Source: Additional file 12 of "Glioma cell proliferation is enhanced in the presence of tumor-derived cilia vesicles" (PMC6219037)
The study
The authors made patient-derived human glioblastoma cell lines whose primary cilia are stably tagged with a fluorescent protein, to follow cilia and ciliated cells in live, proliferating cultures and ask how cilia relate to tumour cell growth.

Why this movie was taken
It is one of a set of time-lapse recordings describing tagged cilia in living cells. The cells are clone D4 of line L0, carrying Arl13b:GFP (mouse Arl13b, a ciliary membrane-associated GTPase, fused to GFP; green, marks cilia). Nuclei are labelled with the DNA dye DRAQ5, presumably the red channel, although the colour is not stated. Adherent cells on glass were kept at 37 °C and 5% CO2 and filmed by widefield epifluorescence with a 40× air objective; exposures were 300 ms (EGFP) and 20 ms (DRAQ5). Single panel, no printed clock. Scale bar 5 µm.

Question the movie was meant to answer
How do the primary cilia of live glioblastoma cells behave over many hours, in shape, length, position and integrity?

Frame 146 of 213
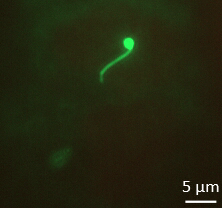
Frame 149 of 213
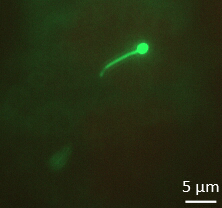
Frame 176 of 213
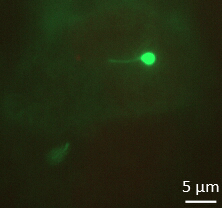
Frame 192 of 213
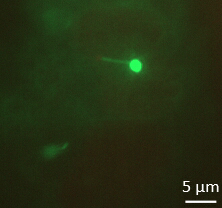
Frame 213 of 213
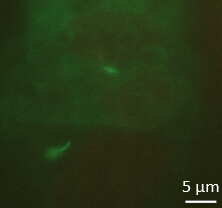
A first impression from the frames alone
The cilium loses its large Arl13b-rich distal bulb and keeps a 2-3 µm stub without visible mitosis. Seen: a gap opens at 194, nearly closes, reopens by 198 and widens to 3-5 µm by 206. The bulb is displaced and blurred at 207 and gone by 208, while a stub persists to 213. No nuclear condensation or division is visible. Known: tip release can precede cilium loss in other cells. Inference: what is lost here is most of the cilium's Arl13b in one roughly 2 µm body, much larger than a typical small ciliary vesicle, so it could be a major export or rapid shortening event. Phototoxicity, or a defect caused by the tag, is an alternative.

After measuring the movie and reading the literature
Tumour cell's cilium drops its bright tip bulb
A tumour cell's antenna-like cilium sheds the swollen bulb at its tip, which here holds most of the visible tagged protein, while a short stub stays behind; the paper's own movie caption already reports the release.

What could not be tested comes first: there is no z-stack, live axoneme label, low-light control or cell-cycle reporter, so why the tip comes off is unknown. What follows is one event in one cilium, with partial repeats.

The first reader saw a real event. The cilium carries a swollen, very bright tip about 2 µm wide. Bulb and shaft are continuous until frame 192. A gap of 1.5 µm appears at 194, narrows to 0.8 µm, reopens at 198 and reaches about 4 µm by 206. Between 206 and 207 the bulb jumps 6.4 µm and defocuses; it is not found again. A shaft of about 3.2 µm stays, its fluorescence unchanged. A second cilium keeps its brightness, so bleaching or a global focus change is not the cause. No nucleus condenses or divides.

In this cilium most of the tagged Arl13b did leave in one body: at least ten times the stub's signal. That does not generalise. In Additional file 6 the released bulb held only 43-52% of the signal. 'Rapid shortening' also fits poorly: the shaft had gone from about 8 to 4-5 µm well before the break and then changed little. In Additional file 6 the cilium persisted after release.

The bulb probably did not float free at once. A loose 2 µm sphere should wander roughly 20 µm in five minutes (my estimate), yet it stayed close for about twelve frames. A thread is only weakly indicated, in 6 of 13 frames.

Loss of a tip bulb with the shaft kept is seen in 2 of 5 other movies, Additional files 6 and 8. Fixed cells of this clone show bulbs without clear acetylated tubulin, so a membrane bleb cut from the tip is the best inference. Overexpressed Arl13b may explain its size, as the authors suggest; parental cells have smaller puncta.

None of this is new. This movie's caption reports a large, 1-2 µm vesicle released by this cilium, the text counts releases in 4 of 206 cilia of the clone, and Fig. 3b shows the sister event. Swelling followed by tip fission is also known after PIP2 synthesis.

One unreported detail is that the shaft dims from its base outwards between about frames 145 and 165. It had dimmed and refilled earlier without a break, and Additional file 6 shows no such dimming, so it is not a general step toward shedding.

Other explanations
1. Bulb only left focus, still joined (about 5%). For: single plane, blurred at 207; brightness along the bulb-stub line beats every off-axis direction in 6 of 13 frames at 194-206. Against: not in 7 of 13; stub blur adds to it; 6.4 µm jump; nothing found for 6 frames while the stub stays in view.
2. Dim intact neck at 194-206, true separation at 206-207 (about 60%; changes timing, not release). For: restricted motion, near-closure at 195-197. Against: no thread resolved.
3. Start of cilium resorption or cell-cycle re-entry: cannot tell. Stub present at 213, no mitosis; the file ends 6 frames after departure. In MOESM6 the shaft dims (partly focus), then is 13 µm or longer again by 34-35 and the cilium persists to frame 80, which is against release committing a cilium to loss, 1 of 1.
4. Light or DRAQ5 damage as sole cause (about 10%). Release also in MOESM6, where no DRAQ5 is stated, but at a longer 1 s exposure; no low-light control.
5. Whole-cilium shedding: excluded by the remaining shaft.
6. Bleaching, splice or repeated frames: excluded.

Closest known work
PMC6219037 (opened; source): the same event in the same movie, reported. What is left is only measurement: share, hovering, shaft dimming, each from one or two cilia.
PMC8789910 (opened, passages; NIH3T3): ciliary swelling then a vesicle leaving the distal tip, 60.8% of cilia after PIP2 synthesis, shortening about 44.5%. Same: swelling, tip release, stub left. Differs: induced, 5HT6 marker.
PMC6699714 (opened, passages; IMCD3): whole and partial cilium shedding with tubulin in shed pieces; discusses decapitation. Differs: axoneme shed.
PMC11724091 (abstract only): actin-dependent ectocytosis and shortening in BBSome-deficient cells.
PMC9438925 (abstract only, review): ciliary ectosomes given as 350-500 nm, smaller than this body.
PMC8492061 (abstract only): tip ectocytosis in C. elegans.

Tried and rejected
Repeated or spliced frames: none. Bleaching or global defocus: rejected by the second cilium. Unsaturated flux from defocused frame 207: 31,800, below the clipped value at 206; this could mean light spread outside the aperture or some real loss, so not used. Thread: 6 of 13 frames only. 'Most of the signal' in MOESM6: failed, 43-52%. Base-first shaft dimming in MOESM6: not found. Stub lengths at 205-207 by threshold (halo) and 196-197 by FWHM (ran into bulb): not used. Peak, area and step columns for MOESM6 locked onto scale-bar text; only component sizes used. MOESM4 as a repeat: withdrawn, ambiguous.

